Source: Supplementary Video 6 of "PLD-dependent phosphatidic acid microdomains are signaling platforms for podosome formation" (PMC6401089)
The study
The authors use human dendritic cells grown from blood monocytes. These cells build podosomes, adhesive, protrusive structures with an actin-rich core surrounded by a ring of adaptor proteins and integrins. The study asks what the enzymes phospholipase D1 and D2, and their lipid product phosphatidic acid, do in podosome formation and maintenance, using inhibitors and fluorescent lipid sensors in living cells.

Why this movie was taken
It is the comparison for a similar movie made with a phosphatidic acid sensor. The cell carries GFP-Akt-PH, a probe that binds the membrane lipids PI(3,4)P2 and PI(3,4,5)P3, and LifeAct-iRFP, which labels F-actin, including podosome cores. No drug is mentioned for this movie. Imaging is live TIRF, which shows only the cell surface next to the glass. Three panels, left to right: GFP-Akt-PH (grey), actin (grey), merge (GFP-Akt-PH green, actin magenta). Printed clock 0 to 14 min; the caption says one frame per second, but the file has 220 frames, so about 3.8 s per frame if evenly spaced. No scale bar is visible in the first and last frames.

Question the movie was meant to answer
How is the GFP-Akt-PH signal distributed relative to the actin at podosomes, and how do both change over time?

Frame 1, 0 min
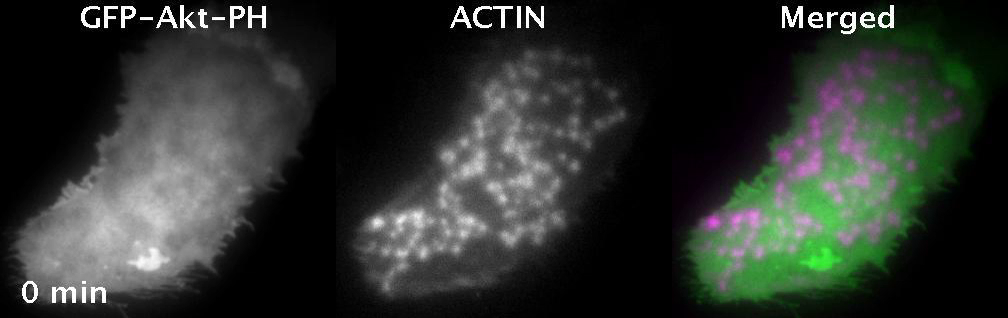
This dendritic cell grips the glass with roughly a hundred podosomes, which LifeAct shows as actin-rich dots spread over much of its underside. From other work, each core is a column of Arp2/3-branched actin that pushes on the substrate, while a surrounding ring of integrins and adaptors, linked to the core by actomyosin cables, holds on. Individual cores turn over within minutes (about 10 min on average in macrophages, PMC5802837), so an array persists by continual assembly and loss. PI3-kinase makes PI(3,4,5)P3, which phosphatases can convert to PI(3,4)P2. Akt-PH binds both, so the movie asks whether these lipids mark podosomes and change with them, as a comparison for phosphatidic acid.

At the start the array is well developed: cores crowd together at one end of the cell and form chains and clusters elsewhere, around core-free gaps. Akt-PH covers the whole ventral surface, including thin spiky edge protrusions with little LifeAct signal, and is not enriched at the cores. Most cores instead coincide with a faint shadow, about 2% dimmer than the membrane around them. Dense core actin may keep out unbound probe, or the lipids may be slightly sparser there. The brightest Akt-PH patch lies near the cell margin, away from most cores, and could be a ruffle, a membrane fold or a site of local PI3-kinase activity. Unbound probe near the glass also adds to the even signal, so it cannot all be read as lipid.

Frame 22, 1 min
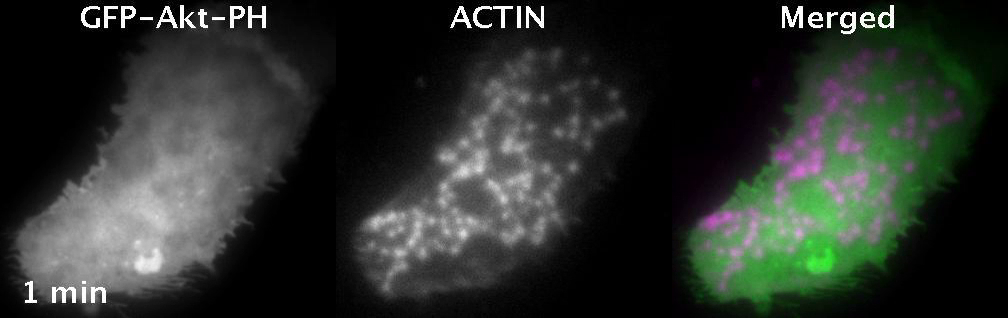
The podosome array holds its overall layout while individual cores are remodelled, which fits the minutes-scale turnover known from other work. Most cores and the core-free gap in mid-cell persist. The brightest core at the crowded end loses much of its LifeAct signal, some cores towards the opposite end dim, and a pair beside the gap draws out into a short chain. These changes probably reflect shifts in the balance of actin assembly and loss within cores, plus small movements between linked neighbours.

Akt-PH does not brighten with the cores. It follows them weakly in the opposite sense: its broad signal falls by about 1% where actin has been gained and rises by about as much where actin has been lost, so the faint shadows shift with the cores. Its clearest change is at the bright patch, which draws in from an irregular, spread shape to a compact, curved one around a darker centre, with no matching LifeAct structure. A membrane fold or cup closing, perhaps macropinocytic, would fit, since such cups are rich in PI(3,4,5)P3 in other cells (PMC5813501), but uptake is not shown. The weaker patch at the far margin spreads into a band, as a shifting ruffle might.

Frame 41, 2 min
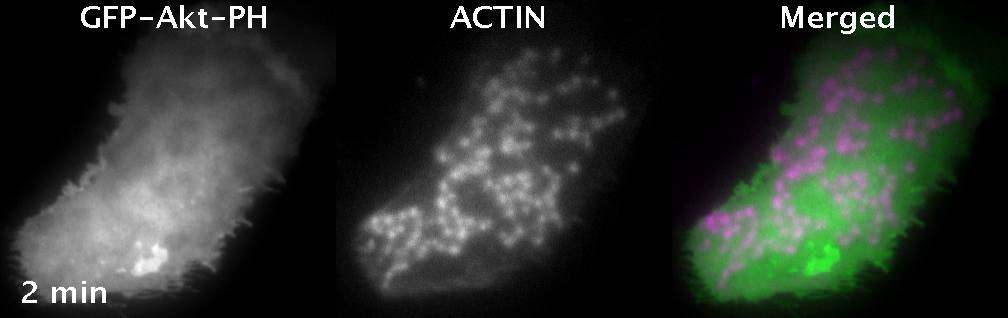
The podosomes rearrange gradually as linked groups rather than appearing or vanishing all at once. The core-free gap in mid-cell persists, but its borders are remodelled: the chain on one side joins the neighbouring cluster, cores on the opposite side gain LifeAct signal, and the bright group between them dims and loosens. Such uneven gains and losses argue against bleaching alone and probably reflect local differences in actin assembly, with actomyosin links possibly pulling neighbours closer.

Akt-PH still shows no bright dots or rings at these cores, so PI(3,4)P2/PI(3,4,5)P3 do not visibly build up as cores grow. Its faint shadows continue to shift weakly with core actin, darkening where actin is gained. The bright patch stays at the same site near the margin, but the curved shape fills in and then becomes irregular and lobed, with small spots beside it. That weakens the earlier idea of a cup simply closing; a persistently ruffling or folding membrane domain fits better, although vesicles forming there cannot be excluded.

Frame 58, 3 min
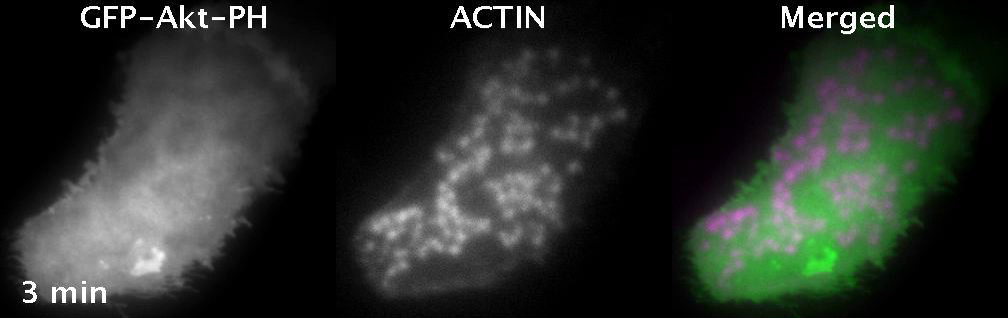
The podosomes tighten into denser groups while the array as a whole stays in place. Beside the mid-cell gap, the loose cluster facing the margin draws together on its gap side and thins out below. Across the gap, the single-file chain thickens as neighbouring cores crowd alongside it, and at the crowded end cores line up into a nearly continuous row. The shifts are gradual, so they probably combine pulling through the actomyosin links with local gain and loss of actin. A slight loss of focus late in the interval also blurs adjacent cores together and exaggerates the crowding. Many cores at the far end dim slightly but remain, which could be weaker actin assembly, bleaching or that blur.

Akt-PH gains no local enrichment where podosomes crowd. It is instead slightly brighter in the core-free gap, by roughly 7%, than in the core-rich membrane around it. The gap is therefore probably in close contact with the glass, and not a place where the cell has lifted off. The bright patch now only reshapes slightly within the same lobed outline, with small spots still beside it. This persistence supports a stable membrane domain over a transient closing cup.

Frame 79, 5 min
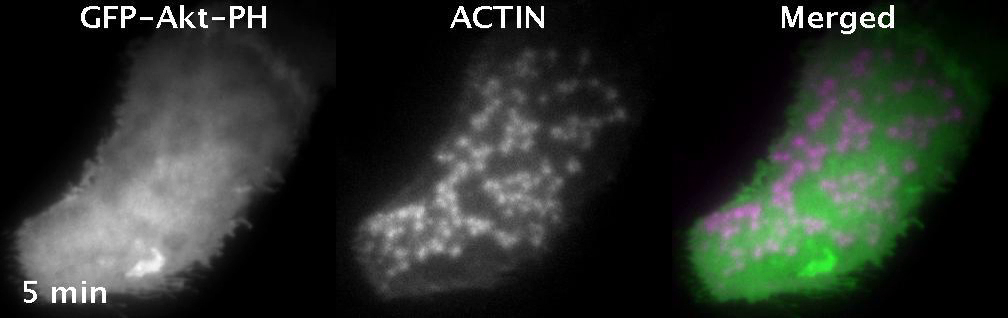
The podosome groups beside the mid-cell gap loosen slightly where they had tightened, so clustering there may be reversible. The thick base of the chain beside the gap gradually thins, while cores below the gap separate as an arm reaching toward the neighbouring cluster. This probably reflects local actin turnover and changing tension between neighbours. Cores elsewhere, including those at the crowded end and in the margin-facing cluster, also look more distinct at the end of the interval. That change comes within about 20 s across the whole cell as both probes brighten, so it is mainly a shift of focus and not cores moving apart. The faint actin arc along the nearby margin fades into a diffuse haze, perhaps because its filaments disassemble or leave the TIRF layer.

Akt-PH again forms no bright dots or rings as these groups rearrange. Its bright patch narrows gradually from a lobed shape with a dark notch to a compact curved streak, and the small spots beside it largely disappear. The site persists, but "stable domain" was too strong: its membrane is still remodelling. Folding, lipid turnover or uptake could explain this, and TIRF cannot separate loss of the spots from their movement inward.

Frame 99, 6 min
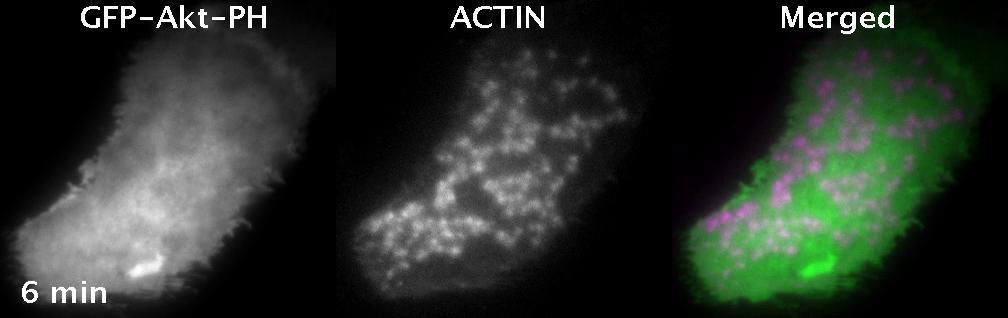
The podosomes keep regrouping without dispersing, which supports reversible clustering. Along the chain beside the mid-cell gap, actin gathers into a short bright cluster of cores at the gap's edge. At the crowded end, the edge row loses its continuity while cores behind it form a denser band running below the gap. Nearer the far end, a string of cores links the central cluster more continuously to the group by the opposite margin. These small, gradual shifts probably combine local actin turnover with pulling between linked neighbours.

Akt-PH shows only faint shadows at the cores and weak, broader variations, still with no bright dots or rings. Its bright patch loses its hooked upper end and narrows by about a quarter at nearly constant length, becoming a compact streak, as a flattening fold would, though lipid breakdown or inward movement would look similar. On the opposite margin, a small lobed protrusion with dark holes grows without clear LifeAct signal, probably a thin membrane ruffle. Because the probe also reports where membrane lies, this need not mean new PI3-kinase activity.

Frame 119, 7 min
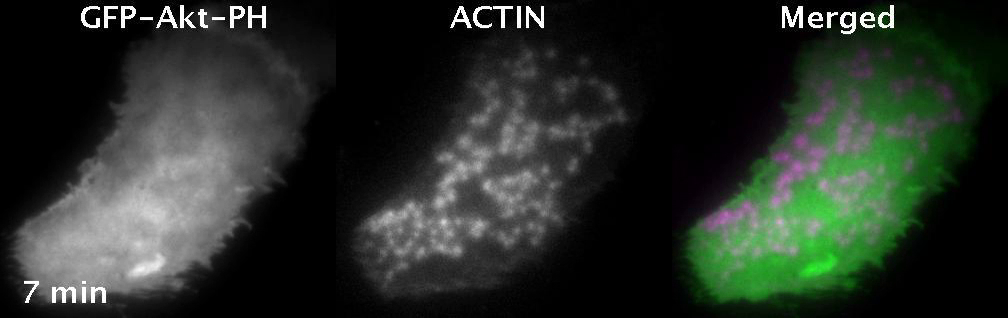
The podosomes loosen again where they had just gathered, and more convincingly than before because the focus is steady, so clustering here does look reversible. The bright group at the edge of the mid-cell gap loses LifeAct signal and thins toward a narrower chain, while cores at the crowded end separate into more distinct, fairly evenly spaced dots. Most neighbours persist and the gap stays open, so this probably reflects relaxing tension between linked cores and local net actin loss, not breakdown of the array.

Akt-PH still forms no bright dots or rings at these cores. A few tiny dark points, sharper than the faint core shadows, become visible in its signal; they are too sparse to match to podosomes. Its bright streak keeps its place, orientation and width but loses about a fifth of its excess signal, consistent with falling lipid levels, a flattening fold or membrane leaving the TIRF layer. On the opposite margin, the lobed protrusion becomes less distinct instead of growing further, as a transient ruffle might when it folds back or spreads into the edge.

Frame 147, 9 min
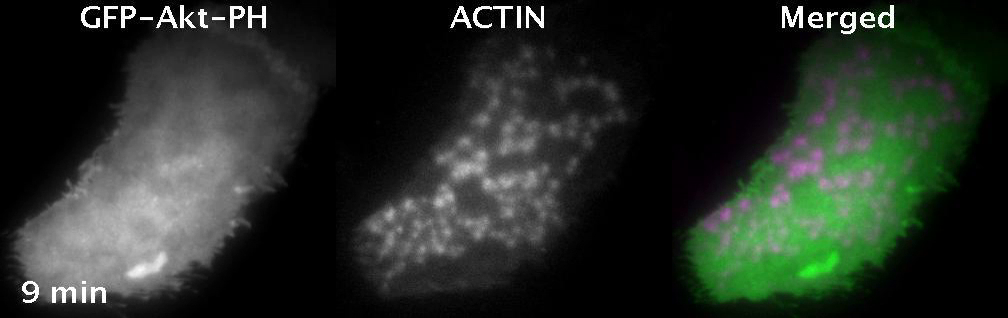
The podosomes split and regroup around the mid-cell gap, gradually and without one synchronous collapse. The chain along one side thins midway until it parts into two compact, bright groups, one at the head of the gap and one on its side. Across the gap, cores on the near edge of the margin-facing cluster line up into a short row while those behind them dim. The bright group below the gap also loses LifeAct signal, leaving the gap rounder and more open. Because some groups hold or gain signal as their neighbours fade, bleaching alone cannot explain this. Local actin loss probably weakens some cores and their links, while remaining tension draws the others together, though tension is not measured here.

Akt-PH stays broad across the gap and both groups, without bright dots or rings. It changes weakly in the opposite sense to actin, falling by about 1% where cores gain LifeAct and rising by about 1% where they lose it. Its bright streak dims slightly further until about 8 min, then recovers and lengthens a little by 9 min. That weakens the idea that it was steadily disappearing, although the cell edge sharpens at the same time, so focus may contribute to the recovery.

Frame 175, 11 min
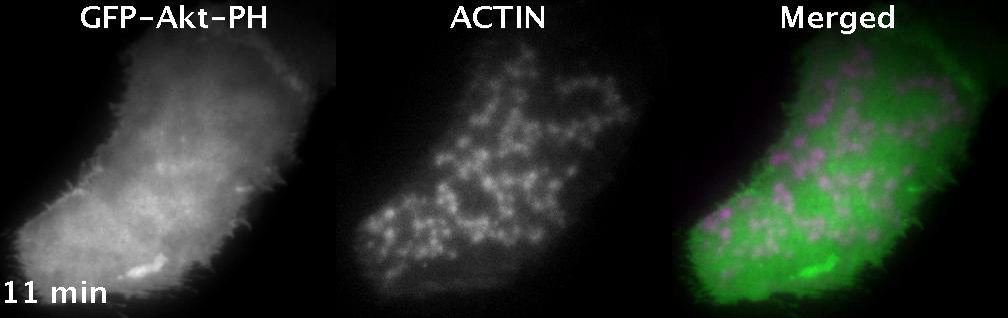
The podosomes are reorganizing around the mid-cell gap into an open, ring-like border, gradually and with the gap itself kept free of cores. The bright group at the gap's head steadily loses LifeAct signal and breaks into smaller, dimmer cores. Meanwhile cores on the margin-facing side come into line along the gap, those below it form a clearer row, and the group on its remaining side stretches along the edge. The central cluster nearer the far end also dims and opens around a darker middle. Local actin loss probably thins the dense groups, while tension through the links between cores could align the rest. General dimming may include some bleaching, but cannot explain the new alignment.

Akt-PH is brightest inside the gap, about 12% above the membrane under the surrounding cores, and forms no bright border, dots or rings. It again falls slightly where actin is gained and rises where it is lost, the opposite of enrichment at growing cores. Its bright streak narrows and dims again, so the earlier recovery was temporary; a flattening fold, lipid loss or inward movement all remain possible.

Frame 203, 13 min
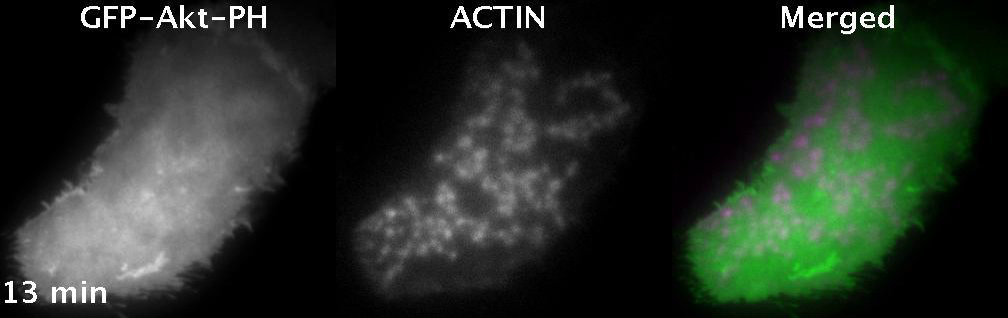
The podosomes are drawing into separate small clusters, and the ring-like border around the mid-cell gap is losing its continuity. At the gap's head, loose cores gradually gather into a compact, rounded group that stands apart from the border. The group on the adjacent side shortens, and the row at its foot dims, while cores facing the margin stay crowded. Nearer the far end, the central cluster rounds into a small rosette around a darker middle, and the string joining it to the opposite-margin group thins until it parts. Actin loss in linking cores, with tension gathering those that remain, would explain this. LifeAct is also dimmer overall, as steady bleaching would make it, but it is no blurrier, so the gathering of cores is not a focus effect.

Akt-PH outlines neither rosette nor border with brighter signal. It still falls by about 1% where actin is gained and rises by about 1% where it is lost, so only the faint shadows move with the cores. Its bright streak thins from a solid patch into a wavy, branched line at the same site, and its excess signal falls by more than half. A refolding membrane would explain the new shape, and lipid loss may accompany it.

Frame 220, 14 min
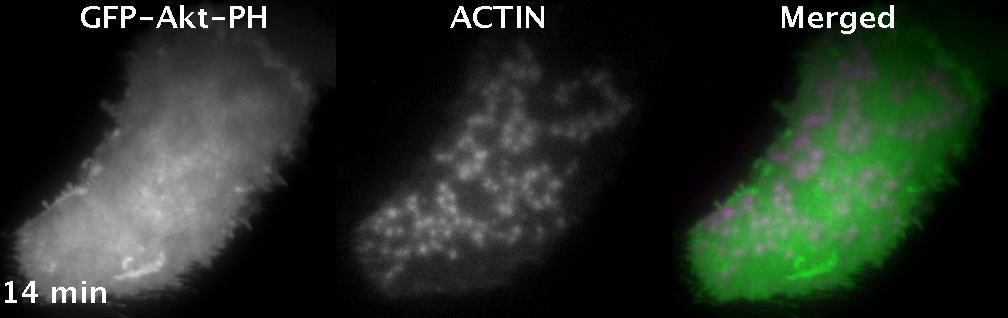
The podosomes open out on the margin-facing side while the array persists to the end of the movie. There the cluster thins beside the mid-cell gap and resolves into smaller groups, including an open rosette of cores around a darker middle. The group at the gap's head stays compact, its brightest cores drawing into a short band, and the loop near the far end dims and breaks along its outer side. Local actin loss and changing tension between cores would fit, with some groups loosening as others hold together.

Akt-PH still shows no bright dots or rings at the cores and only faint shadows, so over 14 min its lipids do not visibly build up at podosomes, although weak enrichment could be hidden by the broad signal. Its most visible changes are at the membrane instead: late in the interval, a small spot beside the bright streak grows into a curled hook, and a similar curl emerges at the opposite margin. Both lack clear LifeAct signal, and support continued refolding or ruffling. Uptake or local PI3-kinase activity remains possible.

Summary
This dendritic cell holds the glass with an array of podosomes. In other work, each is a branched-actin core that pushes on the substrate, ringed by integrins and adaptors and linked to its neighbours by actomyosin. The array lasted all 14 min while its parts were remodelled. Cores tightened into dense groups and chains by 3 min, and groups around a core-free mid-cell gap repeatedly loosened and regrouped between 5 and 9 min. They bordered the gap as an open ring at 11 min, then formed smaller clusters and rosettes by 13–14 min. Focus drifted slightly before 5 min and then recovered abruptly, which exaggerates the first tightening and loosening but not the later ones. Local actin turnover and changing tension probably drive the remodelling, though neither was measured. LifeAct dimmed steadily by about a third, probably mostly by bleaching.

Akt-PH stayed broad across the ventral surface, with faint shadows at the cores. Its most obvious change was at one bright membrane site near the margin, which went from irregular and lobed (0–3 min) to a compact streak (6–11 min), then a thin line with a hooked spot beside it (14 min).

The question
The movie answers clearly that Akt-PH is not enriched at podosomes: it covers core-rich and core-free membrane alike, without bright dots or rings. The relation is weakly inverse. Throughout the movie about three quarters of cores are darker than the membrane around them, by about 2%, and the core-free gap is brighter than its surroundings. Over time, Akt-PH falls by up to about 1% where actin is gained and rises where it is lost in most intervals, though this is not clear between 5 and 7 min. In the companion movie of another cell, the phosphatidic acid sensor is about 7% brighter at cores, so the contrast between the two probes is in direction. The shadow may be unbound probe kept out of dense actin, and not necessarily less lipid. In THP-1 macrophages another PI(3,4,5)P3 probe is enriched at podosome cores (PMC11933580), so brief or weak enrichment here could be hidden by unbound probe. One cell without a membrane-only marker or PI3-kinase inhibition cannot show that these lipids are absent from podosomes or unnecessary for them.

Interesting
First, the bright Akt-PH site persists for 14 min while changing shape, without clear LifeAct signal. In other cells PI(3,4,5)P3 is lost once a macropinocytic cup closes (PMC5813501), so a single closing cup fits poorly. It could be a refolding membrane, repeated uptake or a local PI3-kinase domain. Its persistence is clear; its identity is not. A membrane-only marker, fluid dextran and PI3-kinase inhibition would separate these.

Second, the mid-cell gap stays largely free of cores while its borders change. Akt-PH is 6–12% brighter there than around it through most of the movie, which argues against the membrane having lifted off the glass. An organelle or different adhesions may exclude podosomes. I am confident of the gap, but its cause is a guess. Interference reflection imaging with vinculin and organelle markers could test it.

Third, cores move between dense groups, chains and, late on, open rosettes (11–14 min). This suggests reversible coupling between neighbours, perhaps through myosin tension; in human dendritic cells, blocking myosin II slows actin flow through podosome clusters (PMC5062568). I am fairly confident of the pattern, less so of the mechanism, because LifeAct fades and adjacent cores blur. Tracking cores at higher resolution, before and after acute myosin inhibition, would test this.

